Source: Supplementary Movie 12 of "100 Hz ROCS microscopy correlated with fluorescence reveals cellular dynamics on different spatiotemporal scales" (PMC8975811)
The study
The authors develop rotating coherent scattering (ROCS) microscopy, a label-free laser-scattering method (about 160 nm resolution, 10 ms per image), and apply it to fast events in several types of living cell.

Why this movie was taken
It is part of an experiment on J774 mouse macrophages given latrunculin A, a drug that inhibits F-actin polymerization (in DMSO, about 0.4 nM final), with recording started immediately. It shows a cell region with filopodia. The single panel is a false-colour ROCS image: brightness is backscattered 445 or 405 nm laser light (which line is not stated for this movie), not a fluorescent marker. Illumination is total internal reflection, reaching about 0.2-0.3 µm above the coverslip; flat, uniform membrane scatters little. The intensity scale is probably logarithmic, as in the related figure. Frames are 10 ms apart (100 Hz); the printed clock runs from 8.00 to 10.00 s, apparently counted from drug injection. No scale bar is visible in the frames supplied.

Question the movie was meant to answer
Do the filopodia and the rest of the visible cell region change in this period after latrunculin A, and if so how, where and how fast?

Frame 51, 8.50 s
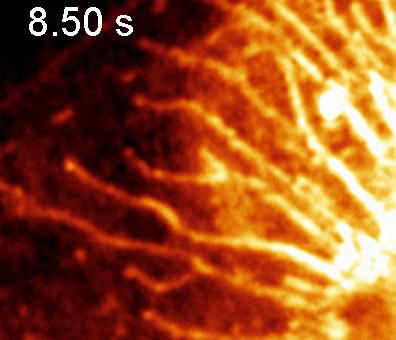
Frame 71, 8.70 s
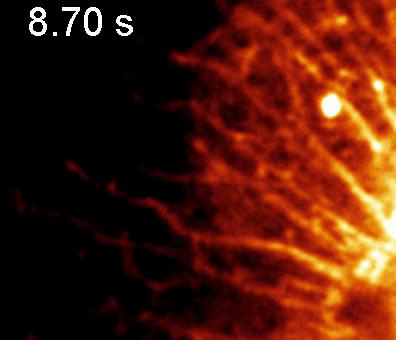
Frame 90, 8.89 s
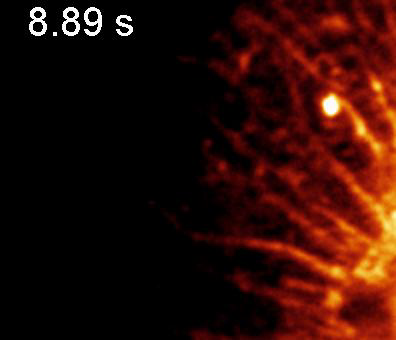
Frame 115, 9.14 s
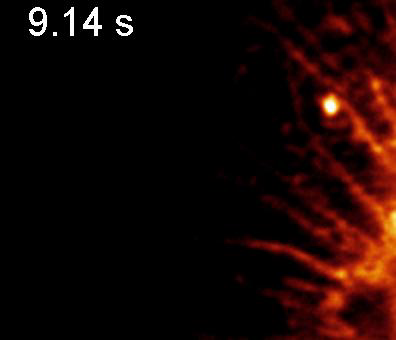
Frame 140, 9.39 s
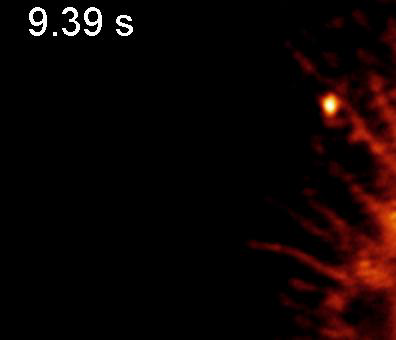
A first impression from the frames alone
Filopodia vanish in place from the outside inward, not by tip retraction. Seen: from about 8.46 s the periphery dims, outermost structures first. Distal tips and bends keep their positions until they drop below the display threshold, and several inner shafts keep their original courses to 10.00 s. From the earlier notes: an edge-enhanced version of this recording shows the outer shafts dissolving segment by segment at about 9.20-9.40 s while the rod on the glass keeps its contrast. Established: monomer sequestration should stop tip growth and shorten bundles only at their turnover rate, and the stated dose is far below the drug's usual affinity for monomers. Inference: the shafts may peel off the glass, or lose their dense core along the whole length, rather than being reeled in as the movie's title implies. A shared optical decline accounts for part of the loss.

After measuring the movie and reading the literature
Filopodia fade in place; outside-in order is display
In one macrophage after latrunculin A, the thin protrusions do not slide inward during the main fade: the recording dims, including most measured objects off the cell, so faint outer parts go black first, and about 0.7 s later the seven traced protrusions lose most of their remaining contrast, for an untested reason.

Filopodia are actin-cored membrane fingers. The paper says latrunculin makes their actin backbones shoot inward at 5 um/s. The first reader saw shafts disappear where they lie, from outside inward. Main limits: one cell, and no glass-normalised raw data, focus record or repeated DMSO controls, so causes are untested.

The observation holds. In Movie 12 brightness falls from about 8.5 s, outermost first. The outside-in order is mostly a product of the display. On 7 of 7 traced shafts the signal halves almost simultaneously, whereas the time each pixel turns black follows its starting brightness (rank correlation 0.96; 0.87 with distance controlled). Distance keeps a weaker independent link (-0.50). Fronts defined by blackness run at 4-9 um/s on 5 of 7 shafts, bracketing the published speed; fronts defined by half-fall run at 18-350 um/s.

Movie 13, the edge-filtered version of the same recording, has no black floor. At 9.1 s, 7 of 7 shafts keep 52-92% of their contrast, and at 9.2 s 8 of 8 tips match within 2 pixels of their places. A 5 um/s front would already have passed 2.75 um inward.

Objects off the cell dim too: 5 of 7 measured on the glass, though 2 spots do not. In Movie 15 the out-of-focus ring drops from 150 to 4 in 0.6 s, while the cell centre holds. In a second drug-treated cell, Movie 16, ring, crescent and filopodia vanish together, at 2.2-2.3 s; the one DMSO cell stays flat. The first phase is therefore probably a shared but non-uniform optical change, not simple laser loss. Focus, height, refractive index and display processing cannot be separated.

At 9.2-9.5 s the seven traced shafts fall again, to 22-47% of their 9.1 s contrast. Four of 7 show no tip-to-base order; 3 of 7 do. Four of 7 glass objects hold within 8%; 3 of 7 weaken by 35-38%. Faint traces stay at most tips, and inner and bottom shafts survive. Lifting off the glass is my preferred guess; core loss, a fast late withdrawal or a further optical change remain open, as does a 0.3 um recoil.

The paper partly contains this: only backbones, not whole filopodia, retract, and Supplementary Fig S7 shows tubes remaining. Fig 3e plots the fade as retraction. I found no correction for shared dimming and no late step there, and nothing comparable in six searches.

Verdict: observation confirmed in one cell; outside-in order largely artefact; peeling or core loss possible only for the late step. The 5 um/s speed needs glass-normalised raw data before use.

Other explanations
A. Backbone reeled in at 5 um/s from ~8.5 s (the authors' reading). For: sloping border in the Fig 3e kymograph. Against: 7 of 7 shafts keep 52-92% of rail contrast and 8 of 8 tips match in place at 9.1-9.2 s; the floor threshold yields similar speeds while half-fall does not. About 0.05 for the 8.5-9.2 s event. For the late step it is not excluded (0.15): 3 of 7 shafts lose contrast in tip-to-base order and faint tip traces remain.
B. Whole filopodia slide inward. Against: tips within 2 px at 9.20 s (8 of 8). For: T1 and T7 best matches sit 7-8 px inward after 9.3 s, but at NCC 0.45-0.63, near the null, so a ~0.3 um late recoil is not excluded. About 0.05.
C. Both steps optical. For: shared dimming; 3 of 7 glass objects weaken at the late step. Against: 4 of 7 hold within 8% while shafts fall to 22-47%. About 0.25 for the late step.
D. Drug chemistry alone. For: the one DMSO panel is flat. Against: off-cell objects should not dim; 0.4 nM is far below usual latrunculin affinity (established knowledge). The control is one cell and nothing in the panel marks the injection.
E. Bleaching or saturation. Scattering does not bleach; saturation affects the bead and base in Movie 12, not outer shafts.

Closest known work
Nearest, opened: PMC8975811, the source paper, same recording and fade; it already reports that whole filopodia do not retract. Left as new: the near-simultaneous half-fall, the shared dimming of most off-cell objects, the resulting doubt about the 5 um/s value, and a separate late step.
PMC4964612 (opened): earlier ROCS paper on J774 filopodia; signal combines actin bundle and membrane, and image quality is stable over thousands of frames; no latrunculin in the passages read.
PMC6689027 (opened): myosin IIA and filopodia adhesion; no latrunculin text.
PMC8960877 (not opened; search result): actin core twists inside filopodia; a different question.
PMC6750930 (not opened; abstract opening): macrophage filopodia leave membrane fragments; latrunculin stops it.
Six searches showed no report of near-simultaneous in-place loss of filopodial scatter, nor a critique of the 5 um/s value.

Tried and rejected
A whole-field correlation map put late drops at a median of 9.37 s (284 of 1080 patches; 796 did not meet the drop criterion; bottom region only 8 of 109). It is weak: the reference frames end just before the drop, which biases the timing, and it includes noisy glass patches. It does not support a claim for the whole cell, which I have dropped. A first version returned no output. Threshold-front fits on Movie 13 recovered a synthetic 5 um/s retraction (5.1), but real shafts gave 5.6 (A), -6.4 (B), 11.9 (C), 5.8 (D), no slope (F) and 12.1 (G); all but F contain points that never cross (9.99 s), so they are not used, though A and D happen to lie near the authors' value. Their median crossings are 9.28-9.52 s, not 8.8 s as in the synthetic. Laser-power loss alone rejected. Per-frame normalised Movie 12 contrast is uninformative once the display reaches zero.

